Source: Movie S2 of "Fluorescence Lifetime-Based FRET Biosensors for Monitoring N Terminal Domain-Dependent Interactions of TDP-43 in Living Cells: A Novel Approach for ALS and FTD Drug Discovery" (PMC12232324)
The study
The authors build live-cell sensors of TDP-43 self-association, use them to screen approved drugs, and test a compound, ketoconazole, in cells and in C. elegans. The worm test compares a strain expressing human TDP-43 in all neurons (OW1601) with a control strain (OW1603), untreated, with DMSO (the drug solvent) or with 10 µM ketoconazole.

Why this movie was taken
It is the solvent condition for the control strain OW1603, which carries an empty vector and an mtl-2::GFP marker but no human TDP-43. Synchronized L1 larvae were grown for 3 days to L4 on agar with 0.2% DMSO, washed, placed in M9 buffer over agar in a 12-well plate, left for 1 min, then filmed swimming for 30 s. Single greyscale view, with no fluorescence shown; worms appear dark on a lighter background. 299 frames, 640 by 480 pixels; no printed clock or scale bar.

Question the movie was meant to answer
How do DMSO-treated control animals move in liquid, and how often do they bend their bodies in 30 s?

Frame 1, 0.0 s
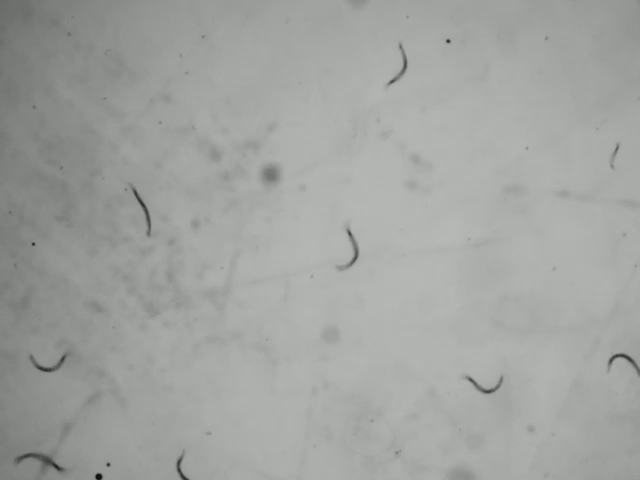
These control worms swim by alternating contraction of the dorsal and ventral body-wall muscles. In C. elegans generally, cholinergic motor neurons excite muscle on one side while GABAergic motor neurons relax the opposite side, and stretch feedback along the body helps pass the bend from head to tail. In liquid, where resistance is low, the crawling S-wave lengthens and speeds up into C-shaped thrashing, typically one to two full cycles per second. Each bend therefore reads out the whole chain of neurons, synapses and muscle. Pan-neuronal human TDP-43 is expected to impair that chain; OW1603 lacks it, so this movie sets the baseline for an intact motor circuit after three days on DMSO, against which any drug effect must be judged.

About nine animals are in view, and most appear to be in a swimming posture: several hold a single smooth C-shaped arc, as expected when muscle on one side is shortened along much of the body. One is nearly straight and another gently S-curved, probably passing between opposite bends, so the animals are not in step; each runs its own rhythm. One looks distinctly smaller, perhaps a slower-growing larva. A still posture cannot give frequency or prove active swimming; the following frames must show the bends reversing.

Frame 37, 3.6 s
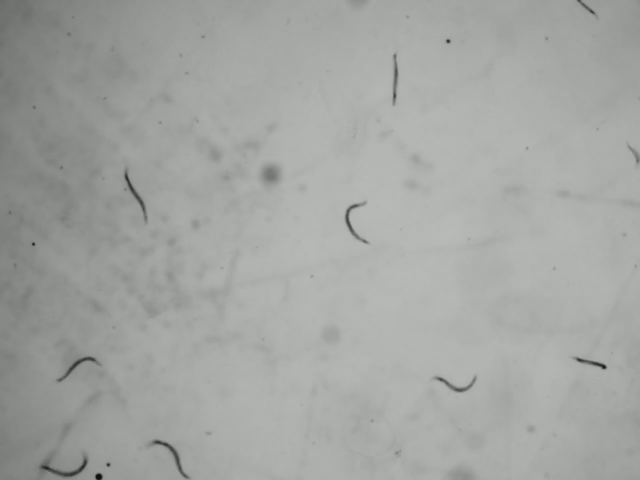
The control animals are actively thrashing: body-wall muscle on one side shortens while the opposite side relaxes, then the roles swap. The worm near the centre flips its C-bend to the opposite side repeatedly, and the lower-right worm cycles from a U through an S to an inverted arch and back. The S-shapes fit bends travelling along the body, with one part already reversing while the rest still holds the old curvature. The nearly straight worm on the left now bends both ways, supporting the idea that it was between strokes.

These strokes produce modest thrust: the central and lower-right worms each advance by only about half a body length in 3.6 s, over three to four full cycles. The central worm repeats its bend about every 1.1 s and the lower-right worm about every 0.9 s, so their rhythm generators run near one cycle per second.

The upper worm bends both ways until about 1.8 s, then stays nearly straight to 3.6 s. A lull in motor drive or bending toward the viewer could explain this; the change is too long to be a passing mid-stroke posture.

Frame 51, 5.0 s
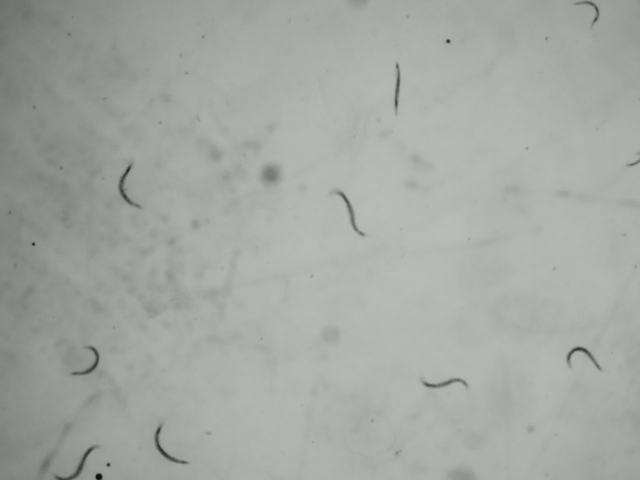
The motor circuit is driving a regular rhythm, and the direction in which bends travel can now be read. In the lower-right swimmer each arch begins at the left end and takes about half a second to reach the right end; the opposite bend follows the same path while the body creeps leftward. Curvature therefore runs backward against the direction of progress, so the left end is the head; this fits head-to-tail coordination by motor neurons and stretch feedback, though the movie cannot separate the two. Half a second is more than half a cycle, so the body holds less than one full wave, as expected in thin fluid, where the wave is longer than the body (PMC4277086).

This worm repeats its shapes about every 0.9 s (1.1 cycles per second), and the central one about every 1.2 s (0.8), slightly slower than before. The left worm bends deeply toward one side and only slightly back, perhaps from steering or body roll. The upper worm did flex at 3.8 s, then made only shallow bends, so it is not continuously paused; weak strokes or out-of-plane bending remain possible.

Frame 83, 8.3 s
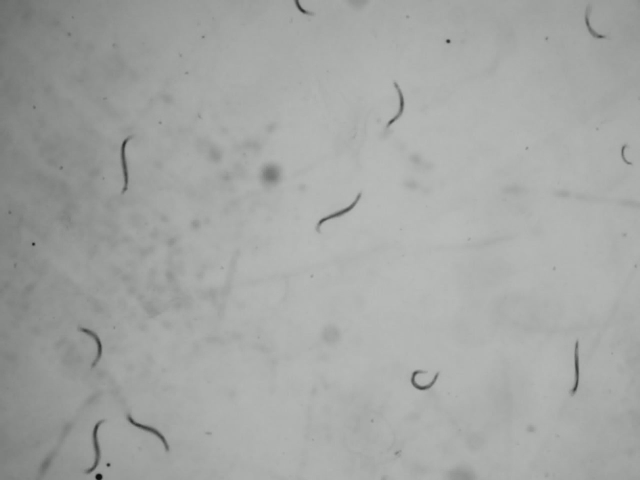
The control animals vary stroke depth and steer without losing their rhythm. The upper worm, nearly straight until about 6.1 s, bends at its lower end by 7.1 s and then makes clear C-bends to opposite sides at 7.8 and 8.3 s, so its weak phase was temporary and its muscles can still bend it both ways. The left worm bends to only one side between about 5.3 and 7.1 s, clearly at 5.9 s and weakly afterwards, then bends both ways again by 8.1 s. Shifts in motor drive could explain both, though rolling about the body axis would also hide bends from this view.

Three animals curl tightly in turn: the lower-right swimmer's neighbour at 6.6 s, the central worm at 7.1 s and the lower-right swimmer itself by 8.3 s. The first two have already uncoiled along new axes. These resemble the deep turns C. elegans uses to reorient, probably from prolonged muscle contraction on one side, but dorsal and ventral cannot be distinguished here. The lower-right swimmer's curl grows out of its normal rhythm: it had been going U, arch, U in about 1.0 s while creeping leftward, and the last U simply kept deepening at the leading end, supporting the head assignment.

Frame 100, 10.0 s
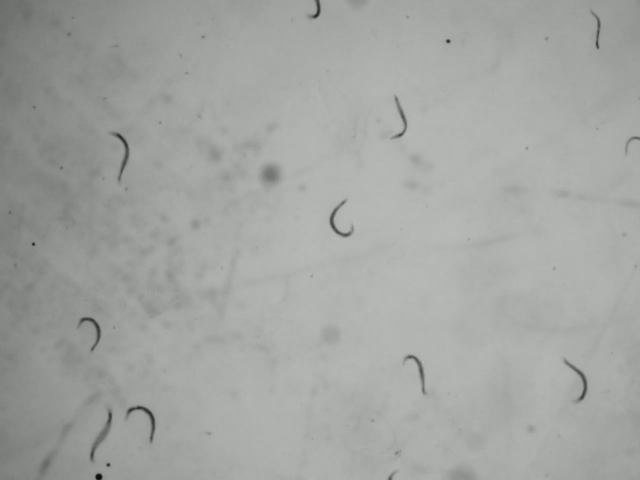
The control animals keep beating at about one cycle per second while some briefly break the alternation to turn. The upper worm repeats the same bend at 8.3, 9.1 and 10.0 s, so its stroke has stayed regular since its weak phase. The left worm again bends clearly both ways, which argues against a lasting defect of nerve or muscle.

The lower-right swimmer opens from its curl into an S between 8.5 and 8.8 s and is beating along a much steeper axis by 10.0 s. The central worm coils almost into a loop at 8.9 s, opens from 9.1 s and leaves nearly at right angles to its earlier axis, already bending again by 10.0 s. The top-right worm holds a deep bend to one side from 8.6 to 9.7 s, about twice a normal half-stroke, then straightens. Head and neck motor neurons probably bias muscle to one side during such turns while the rhythm generator stays ready to resume, but tilting of the coil could exaggerate its tightness.

At this pace a steady swimmer would make roughly 30 full cycles in 30 s, with turns lowering the count without implying weakness.

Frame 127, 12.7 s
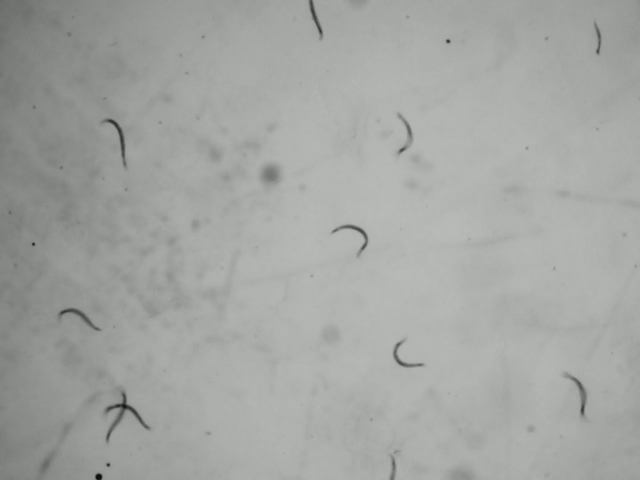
The motor circuits hold their rhythm even when two bodies meet. The two lowest animals on the left touch by 10.5 s and lie crossed at 11.8 and 12.7 s, yet both keep bending. The right-hand one swaps an arch for the opposite bend at every sample, repeating about every 0.9 s, so contact neither blocks its muscle alternation nor triggers an obvious escape. Elsewhere, closely packed worms can synchronise by pushing on each other. These two do reverse together, but their paired postures at 10.0 s, before contact, match those at 10.9 s, so this gives no evidence of coupling.

The worm just above them and the upper worm show a similar 0.9 s cycle, supporting the baseline of about 1.1 cycles per second. The left and far-right worms look nearly straight around 10.9 to 11.3 s, then bend both ways by 12.7 s. Probably their strokes briefly weakened, although rolling or repeated mid-stroke sampling could look the same. The central worm has resumed alternating after its turn.

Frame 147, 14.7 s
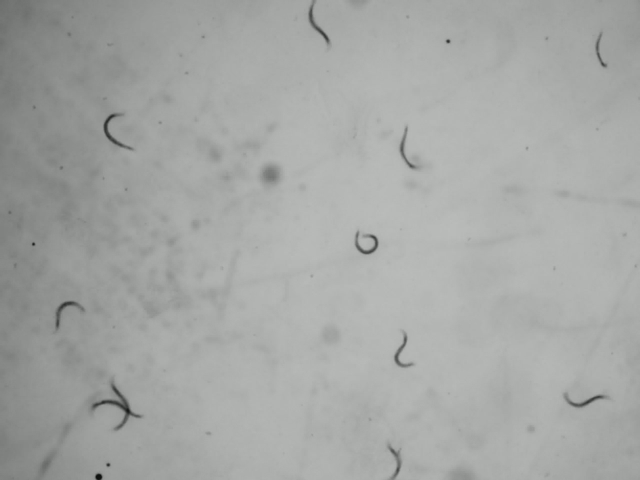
Three control animals now make deep turns: body-wall muscle on one side contracts until the body curls almost into a loop. The lower-right swimmer is coiled from about 14.0 to 14.4 s and has opened into an S by 14.7 s. Its neighbour nearer the edge curls by 14.4 s and is bending normally again by 14.7 s, while the central worm is still coiled. In the central worm the curl starts at the leading end around 14.0 s and spreads backward, suggesting that turning extends an ordinary half-stroke rather than needing a separate movement. All three have coiled before, and each curls to the same side of its body as last time. This fits the ventral turns known in C. elegans, where monoamine signalling promotes ventral muscle contraction during escape (PMC3614513), though the ventral side cannot be identified here. Their near coincidence could be chance; no shared trigger is visible.

The crossed pair still overlaps after about 4 s, so prolonged overlap has not stopped their motor rhythm. The more upright animal repeats in about 0.9 s and the other in about 1.0 s, so their relative phase slips. That favours separate rhythms over tight coupling; they may lie at different depths.

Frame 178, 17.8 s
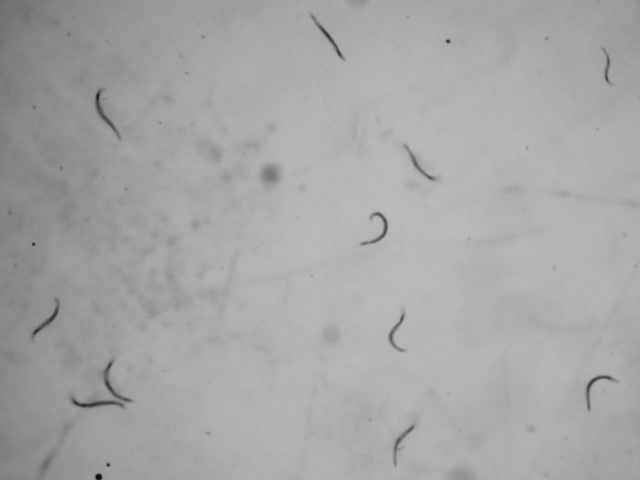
The motor circuits of the crossed pair run through their separation at different tempos. The lower animal goes from arch to arch in about 1.3 s (15.0, 16.3 and 17.6 s), while its partner repeats in about 0.9 to 1.0 s, so two overlapping bodies do not force a common rhythm. The overlap slides from mid-body toward the ends; they part briefly at 17.6 s and by 17.8 s touch only near their tips. Ordinary thrashing probably carried them apart, as neither makes a distinct escape.

The central worm opens from its coil into an S by 15.2 s, coils again near 16.4 s, then is hooked once more at 17.8 s, each time to the same side. Its axis changes while it advances only about a quarter of a body length, so repeated one-sided contraction seems to trade progress for reorientation.

A worm that has come in from the top edge bends deeply at 15.7 s but is almost straight from about 17.2 s, while the far lower-right worm goes from shallow bends to a deep arch. The upper worm followed earlier, now just above the central one, keeps its deep strokes. Stroke depth thus waxes and wanes in some controls, probably through motor drive, although body roll could mimic the shallow phases.

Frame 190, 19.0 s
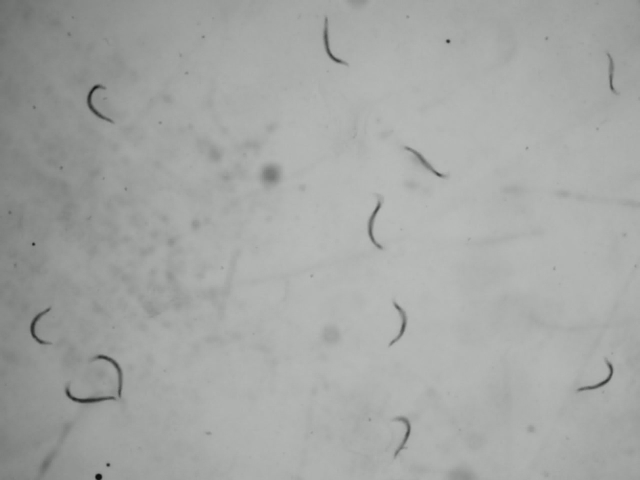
The motor circuits are running at or slightly above the earlier pace. The lone worm above the pair goes from deep C through S to the opposite C and back in about 0.8 to 0.9 s, and the far lower-right worm repeats its arch from 17.8 to 18.6 s, so some controls reach about 1.2 cycles per second. The intervening S-shapes fit muscle contraction travelling along the body rather than the whole side switching at once.

The central worm closes almost into a ring at 18.2 s, uncoils by 18.4 s and bends to the opposite side by 18.8 s, so its turn feeds straight back into alternation. The pair come apart at 18.4 to 18.6 s, then their tips meet again at 19.0 s; both keep reversing, so the rhythm does not need contact. The upper worm regains bends to both sides. The left worm bends deeply to one side at 18.0 and 19.0 s but is nearly straight between, probably steering or rolled.

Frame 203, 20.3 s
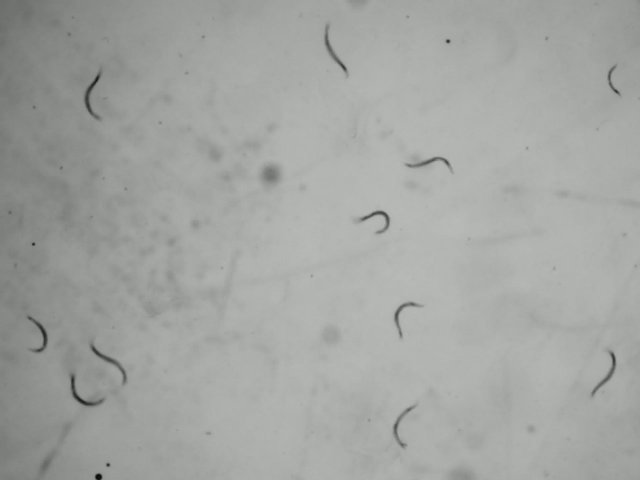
The motor circuits of two control animals break their alternation to turn, while the others keep their pace. In the central worm, a bend begins at one end at 19.2 s and spreads until the body is nearly a closed ring by 20.1 s, then starts opening by 20.3 s. Muscle on one side thus stays dominant for about 1 s, roughly twice a normal half-stroke, again as if an ordinary bend were prolonged. The worm just above it turns faster: it hooks at 19.2 s, is tightest at 19.7 s and by 20.1 s forms an S along a new axis, so turn duration varies, probably with how long head and body motor drive stays biased.

The lone left swimmer repeats in about 0.9 s and the former crossed pair in about 1.0 to 1.1 s. The pair, clearly apart from 19.4 s, beat almost in opposition: the lower animal reaches its arch at 19.7 s, the upper one at 20.1 s. Each rhythm therefore runs without contact and without matching its neighbour's phase. The left worm still bends one-sidedly, perhaps steering or rolled.

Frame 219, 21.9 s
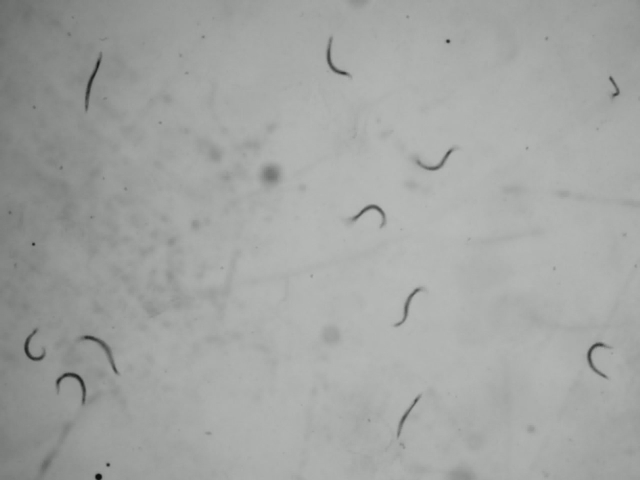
The central worm's motor circuit makes its deep turns within the ordinary alternation. It uncoils into an S by 20.6 s, bends the opposite way by 20.8 s, then curls again on its original side, almost closing at 21.6 s and reopening by 21.9 s. The cycle takes about 1.6 s, with one half-stroke much deeper, probably because head and body motor drive stays biased to one side. Each of these bends starts at the same, left-hand end, which is therefore probably the head.

The former crossed pair run about a quarter cycle out of phase: the lower animal reaches its arch at about 20.8 s, the upper at 21.1 s. Their lag was nearly half a cycle in the previous beats, so it is shrinking, which favours separate rhythms over strong coupling. They and the lone left swimmer repeat in about 1.0 to 1.1 s, the far-right worm in about 0.9 to 1.0 s.

The upper-left worm still bends to only one side, yet rhythmically. The lowest central worm is nearly straight at 20.8 s, bends once at 21.2 s and is shallow again; a dark, foreshortened tip at 20.8 s suggests out-of-plane bending rather than weak muscle.

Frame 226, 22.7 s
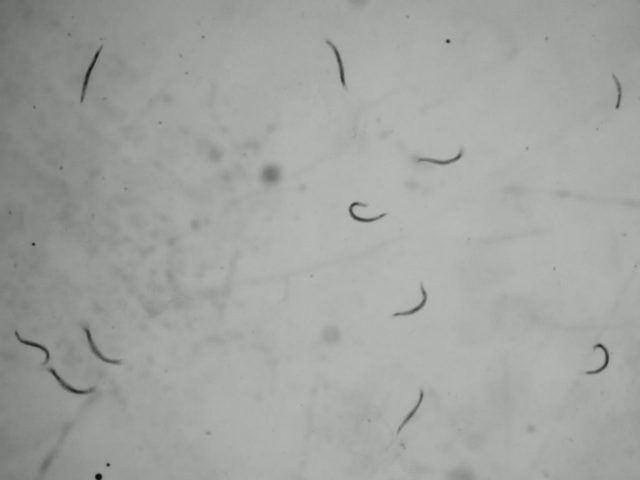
The motor circuits launch each new bend at one end while the old bend is still leaving the other. In the former crossed pair, a reversed bend forms at the upper-left end by 22.3 s and runs toward the opposite tip by 22.7 s, so that end is probably the head. Their phase lag has shrunk to about 0.1 s. The lower animal's cycle is slightly longer (about 1.1 against 1.0 s), which is enough to cause this drift, but mutual pull through the fluid is not excluded.

The lone left swimmer curls almost closed at 22.1 s, then opens into an S within about 0.3 s. Its tip nears or touches the pair's lower animal, yet both keep reversing.

The central worm now hooks its leading, left end deeply toward the opposite side from its last curl, weakening my idea of a lasting bias to one side. The far lower-right worm also reverses into a deep hook, taking about 0.7 to 0.8 s, slower than its recent half-strokes. The worm above the centre completes a cycle in about 1.1 s.

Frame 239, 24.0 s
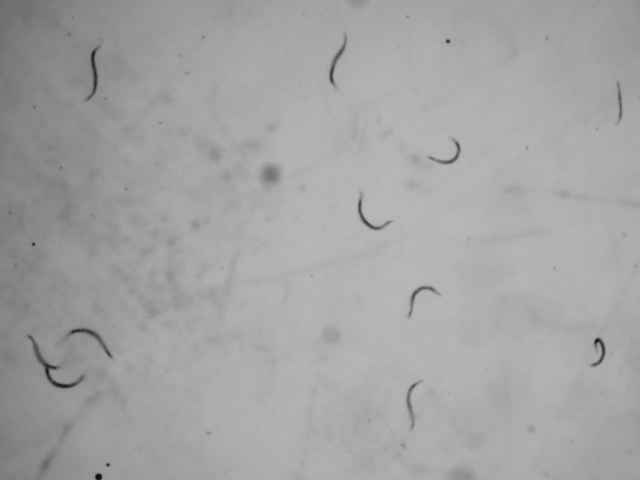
The central worm's motor circuit reverses the direction of its body wave. Until 22.9 s every bend began at its left end, the end it was advancing toward; from about 23.0 s each new bend starts at the opposite, lower-right end and runs to the left. It is probably now swimming backward. In C. elegans generally, backward waves are driven by the A-class motor neurons, themselves oscillators separate from those for forward movement (PMC5780044). The switch follows its deep head hook, and no touch or other trigger is visible. Its cycle is about 1.3 s.

The former crossed pair keep separate rhythms. Both are near full arch at 23.1 s, but by 24.0 s the upper animal is arching again while the lower still holds a U, so the lower has gone from leading to lagging. This favours slightly different intrinsic rates over locking through the fluid. The lower animal also hooks against the lone left swimmer from about 23.5 s, and drag there may prolong its stroke.

The far lower-right worm makes a modest counter-bend and then curls tightly, probably to turn. The lowest central worm bends deeply again. The upper-left worm, one-sided for several seconds, bends deeply to its other side at 23.6 s, so neither muscle side has failed.

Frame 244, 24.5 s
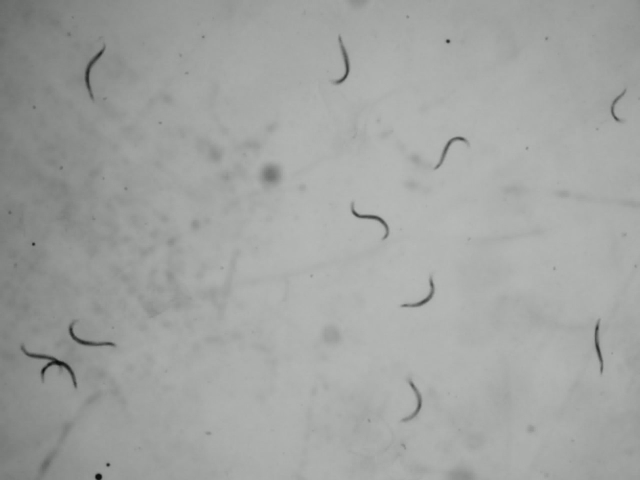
The control animals' motor circuits finish a half-stroke in about 0.3 to 0.5 s, even in contact. In the former crossed pair, the lower animal swaps its U for an arch in about 0.5 s while overlapping the lone left swimmer. This weakens my suggestion that drag there prolongs its stroke. Its upper neighbour changes from arch toward U over the same interval, leaving the pair close to antiphase. The new bend starts at its upper-left end while the far end still holds the old curve, supporting that end as the head.

The central worm still sends its bends from the lower-right end toward the left, so its reversed wave was not a single stroke.

The far lower-right worm stays curled until 24.2 s, then extends almost straight within about 0.1 to 0.2 s. Release of the contracted side, elastic recoil of the body and contraction opposite could all contribute. The lowest central worm reverses in about 0.4 s. The upper-left worm swings back from its deep counter-bend to its earlier favoured side, with the bend again running down from its upper end, so it is now alternating both ways.

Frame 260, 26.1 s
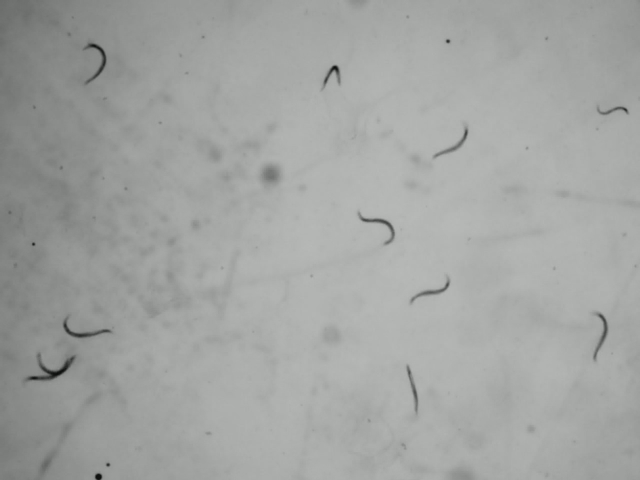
The motor circuits now differ almost twofold in pace, and a single animal can change its own. The upper member of the former pair goes from U through S to arch and back to U in about 1.6 s, against its earlier 1.0 to 1.1 s, while the far lower-right worm and the one below the centre cycle in about 0.9 s. The slow stroke runs smoothly and stays deep, so motor drive probably slowed without muscle weakening. I earlier explained the pair's phase drift by slightly different rates; changes within one animal's rhythm could produce it too.

The lower animal and lone swimmer, still overlapping, form U's together at 25.0 s, arches at 25.6 s and U's again at 26.1 s. Contact may be aligning them, but one cycle cannot exclude chance.

The central worm keeps its reversed wave and slips slowly toward its lower-right end. The upper-left worm bends both ways, now more deeply to the side it had been neglecting.

The top-right worm curls tightly at 25.6 s and opens into an S roughly at right angles to its old axis, a quick turn. The upper worm folds into a hairpin by 26.1 s, probably starting one, although tilt could sharpen the fold.

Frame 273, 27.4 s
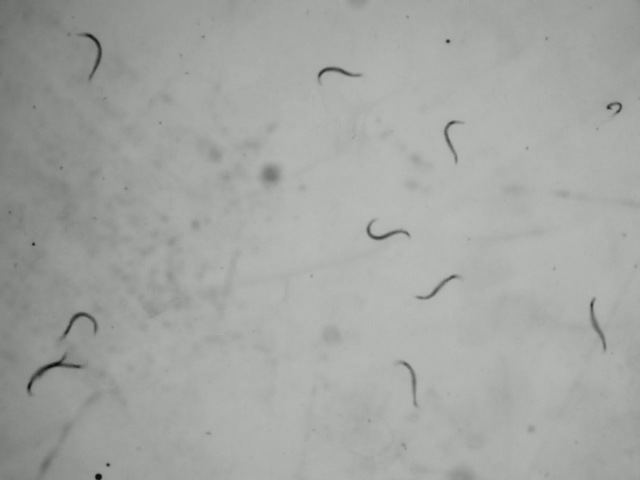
The control animals' motor circuits keep separate tempos, and the slow one is sustained. The former pair's upper member is deepest in a U around 26.3 s and in an arch around 27.2 s, a half-stroke of nearly 0.9 s, so its slowing was not a single prolonged stroke. The worm below the centre and the far lower-right worm repeat whole shape sequences in about 0.9 s. The central worm still swims with a reversed wave: each bend starts at its lower-right end, its trailing end until 22.9 s, and the cycle has lengthened to about 1.6 s.

The upper worm's hairpin opens within 0.2 s and its next strokes swing it nearly horizontal, confirming a turn. The worm above the centre closes into a ring by 26.8 s, then opens into an S by 27.2 s on a steeper axis; the top-right worm is still curled after about 0.6 s.

The overlapping two arch together at 26.5 s but seem oppositely bent at 26.8 s, weakening my idea that contact aligns them. The upper-left worm bends deeply at 26.3 and 27.5 s and only shallowly between, so it is lopsided again, but toward the opposite side from before. A fixed weakness of one side cannot explain that; steering or a roll of the body could.

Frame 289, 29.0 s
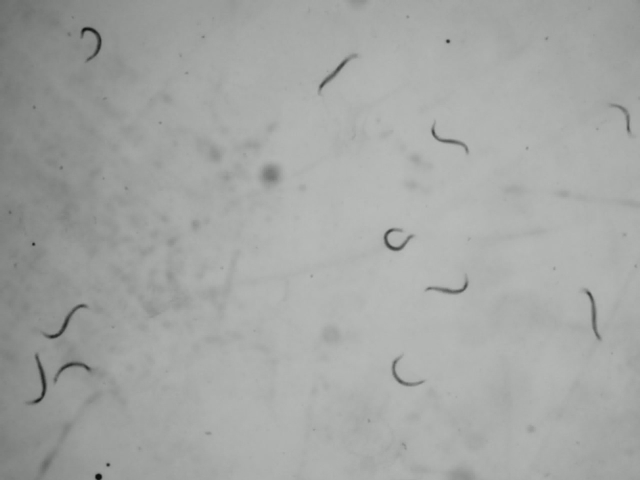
The motor circuits can speed up again as well as slow down. The former pair's upper member repeats its arch and following S after about 1.3 to 1.4 s, against the earlier 1.6 to 1.7 s, so its slowing was temporary, which argues against fatigue. Each new bend still starts at its left end.

The two animals below it both repeat in about 0.8 to 0.9 s and keep a fixed phase while sliding apart between 28.5 and 29.0 s. This gives alignment more support than I last allowed, though matched rates explain it equally well.

The worm above the centre closes into a ring at 28.2 to 28.5 s, to the same side as its two previous rings, and opens into an S on a nearly horizontal axis. Repeated turning to one side fits a ventral bias, though the ventral side cannot be seen. The central worm, still sending bends from its former trailing end, curls deeply by 29.0 s. The upper-left worm is almost straight from 27.9 to 28.3 s, then bends from the upper end to its newer favoured side, so its lopsidedness persists in that direction.

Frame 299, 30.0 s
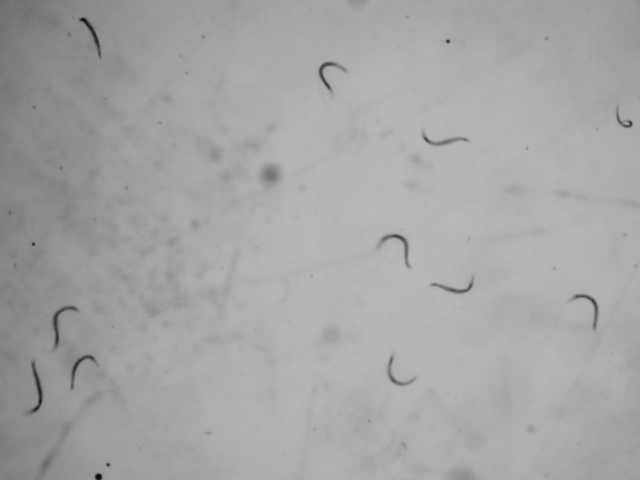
The control animals' motor circuits end the 30 s still alternating at full depth, with no general decline. The far lower-right worm returns to its arch after about 0.8 s, and the worm below the centre and the two lowest left animals repeat in about 0.9 to 1.0 s. Those two keep their phase without evident contact, so touch is not needed, though fluid coupling or matched rates could still explain it. Their neighbour goes from U to deep arch in about 0.6 s, confirming its recovery.

The central worm's coil opens within about 0.2 s as an opposite bend forms at its right end and travels left, so its reversed wave has lasted some 7 s. The body has slipped only about 0.6 of its length toward that end, as expected of slow backward swimming. The upper worm holds one bend for about 0.8 s, and the top-right worm curls tightly from one end, both probably turning. The upper-left worm straightens without a clear counter-bend.

Animals in view throughout completed about 20 to 30 full cycles, or 41 to 60 bends counting both sides, the central worm fewest. Any solvent effect requires comparison with untreated controls.

